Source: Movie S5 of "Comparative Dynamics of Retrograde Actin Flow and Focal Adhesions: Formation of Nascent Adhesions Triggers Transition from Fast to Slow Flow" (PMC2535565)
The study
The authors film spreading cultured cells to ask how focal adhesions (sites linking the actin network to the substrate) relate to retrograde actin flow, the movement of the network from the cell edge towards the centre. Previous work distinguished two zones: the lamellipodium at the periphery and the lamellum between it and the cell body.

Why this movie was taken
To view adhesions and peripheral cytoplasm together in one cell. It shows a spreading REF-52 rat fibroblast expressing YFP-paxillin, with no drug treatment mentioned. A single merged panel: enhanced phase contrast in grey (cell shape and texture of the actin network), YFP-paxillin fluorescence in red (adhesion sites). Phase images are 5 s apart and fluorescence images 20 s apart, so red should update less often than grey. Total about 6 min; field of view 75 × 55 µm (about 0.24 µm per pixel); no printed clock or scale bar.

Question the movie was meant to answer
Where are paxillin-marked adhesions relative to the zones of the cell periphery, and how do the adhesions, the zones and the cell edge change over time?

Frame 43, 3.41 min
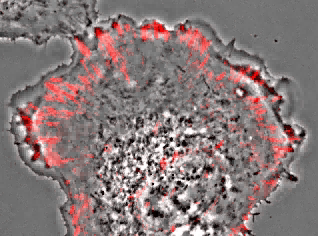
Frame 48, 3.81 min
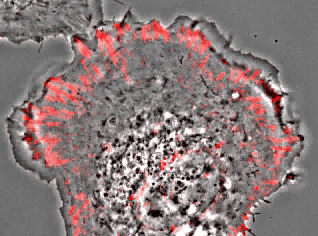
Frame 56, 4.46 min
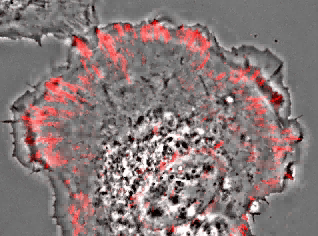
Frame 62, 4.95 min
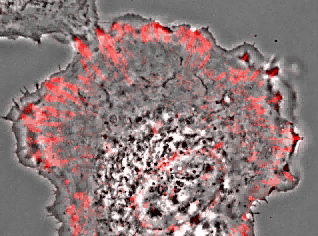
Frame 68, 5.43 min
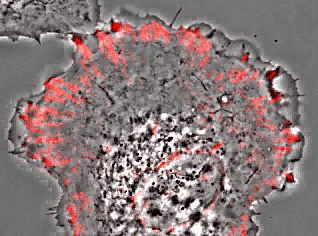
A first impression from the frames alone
An adhesion site that appears after the fold, the reverse of the usual order. Seen: the collapsed sheet forms a dark rod by about 3.2-3.4 min. Its outer end shows no clear paxillin through 3.73 min. A paxillin spot appears there at 3.81 min, enlarges, and stays within about 0.5 µm to the end while later lamellipodium advances past it and collapses back. The three clearest right-flank adhesions show paxillin in flat sheet before the fold. Inference: a collapsed ruffle pressed onto the substrate may seed an adhesion, giving a second, fold-first route that would limit the rule that adhesions precede border formation. Unbound paxillin in thick cytoplasm is a rival for the early signal, but persistence while the surrounding sheet flattens and refolds argues against thickness alone.

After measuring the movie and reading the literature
Real adhesion; the fold-first order is unproven
In one event a lasting adhesion appears inside a folded piece of the cell edge, but adhesion images came only every 20 s, and this movie missed one of two early adhesions that a sharper movie of the same cell shows, so whether the fold came first cannot be told.

The test that would settle the order, paxillin imaged during compaction beside a thickness or contact marker, is not in the data. What follows concerns one event in one cell.

The first reader saw a collapsed sheet form a dark rod on the lower right flank, then a paxillin spot appear in it, and proposed that a fold can seed an adhesion. The spot is real. It rises from background (peak red excess 8-17, frames 38-41) to about 50 (42-45), 135 (46-49) and 180 (50-53), and lasts to the end. It survives when the sheet flattens and the dark mass sits elsewhere at frames 61-63, and Fig. 2A shows it as a sharp streak. Thick cytoplasm alone is an unlikely explanation. It drifts about 0.9 µm, more than stated.

The order is the weak part. Red is refreshed every fourth frame. The sheet compacts at frames 39-42. The red shown at 39-41 is the old image from 38, taken when the sheet had only begun to darken; the next, at 42, already holds a faint spot. Onset is thus 3.32 min (faint) or 3.65 (clear), not 3.81. Compaction and adhesion fall inside one sampling interval.

A control inside the paper shows that S5 can also miss early adhesions. Movie S6 is a sharper crop of the same cell and maps onto S5 at correlation 0.95 with a fixed 49-frame offset. Both S6 births show paxillin in flat sheet before darkening. S5 missed one: the right-hand one turns clearly red only after its rod, so it would have been called fold-first. S5 did catch the other, left-hand and brighter, in time. One miss in two makes blindness at the target plausible, not shown. S7 has faint paxillin in flat sheet, but it fades, and bright red and rod then start together. S8 shows actin and paxillin brightening together in folds with no clear order. S9 has no rods. No movie opened (0 of 4) shows a clear fold-first birth.

The likeliest reading is the paper's own: a nascent adhesion disturbs flow and dense material collects there within seconds. Against it, a dark ridge lay a few pixels away from about frame 29 without detectable red, and the spot grew more slowly than the S6 example. A simultaneous or fold-first birth is not excluded. Work in the same cell line already describes adhesions on rod-like filopodia maturing through lamellipodial cycles.

In sum: real adhesion; the apparent reversal is unproven, most likely a sampling and detection effect; mechanism untested. TIRF of paxillin with a volume marker at 1-2 s intervals would settle it.

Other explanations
1. Fold or rib first: a collapsed ruffle or microspike seeds the adhesion. About 20%. For: earlier dark ridge without red; red absent at 38 and present at 42; S5 caught 1 of 2 early adhesions, so absence at 38 carries some weight. Against: timing lies inside one fluorescence interval; 0 clear fold-first births elsewhere. Substrate contact untested.
2. Simultaneous: one local slowing of actin flow both piles up the sheet and reinforces an adhesion. About 15%. For: S7 bright red and dark spot start in the same frame; the Fig. 2 legend says the dark zone is seen 'simultaneously'. Against: in 2 of 2 S6 births paxillin precedes darkening.
3. Unbound paxillin in thick cytoplasm throughout. Under 5% for the persistent spot: red stays when the dark mass moves off and the sheet flattens, and dark material in frames 27-41 carried almost none (mean 7-14). It may contribute at 42-49: in S8, folds brighten in actin and paxillin together and leave narrow paxillin streaks when they flatten. No volume marker, so untested.
4. Pure overlay artefact (red shown only on dark pixels). Unlikely: held-frame tests fit an additive-like merge far better than a lighten/maximum merge. The fit is loose (held-frame slope median 0.64), and white halos leave little headroom for red.

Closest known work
Nearest opened: PMC2535565 (source): same cell, marker and phase-dense rods at new adhesions; states adhesion first, then dense material. Left as new: nothing established; only one event of undetermined order.
PMC4167701 (passages opened; Hu et al. 2014): spreading REF52 cells with beta3-integrin-EGFP; adhesions on filopodia shafts mature only where the lamellipodium cycles through protrusion and retraction. Same: an adhesion at a rod-like structure is overrun by repeated lamellipodial cycles and grows. Differs: filopodia and integrin, not a collapsed ruffle and paxillin.
PMC11507850 (passages opened; ruffle review): cites ruffles as a result of inefficient lamellipodial adhesion, and says suppressing ruffles increases nascent adhesion growth; no ruffle-to-adhesion seeding in the passages read.
PMC2910478 and PMC5651867: seen in search only, not opened.
Lead from memory, not found in the searches: Rinnerthaler, Geiger and Small 1988, ruffles and microspikes in the initiation of focal contacts. If recalled correctly, a ruffle-first route is already an old idea.

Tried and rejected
A lighten/maximum overlay making red visible only on dark: rejected, since held-frame pairs gave medians near additive (observed 76 against 70 additive, 110 screen, 152 maximum). The brightest bin lies between additive and screen (170 observed; 131, 207). Screen-corrected red was computed but not relied on. Registering S7 onto S5 gave only 0.78 with inconsistent positions, so no shared event is claimed. Whole-movie red level jumps at some updates (for example 13.6 to 18.4), but changes little over the target window (15.5 to 16.7 at frames 38-50). S9 was tried as a rod control and has no rods. My earlier claim that S5 simply lacks the sensitivity was narrowed: it missed 1 of 2 births. Not done: a systematic count of all births in S5. Two scripts failed and were rerun.

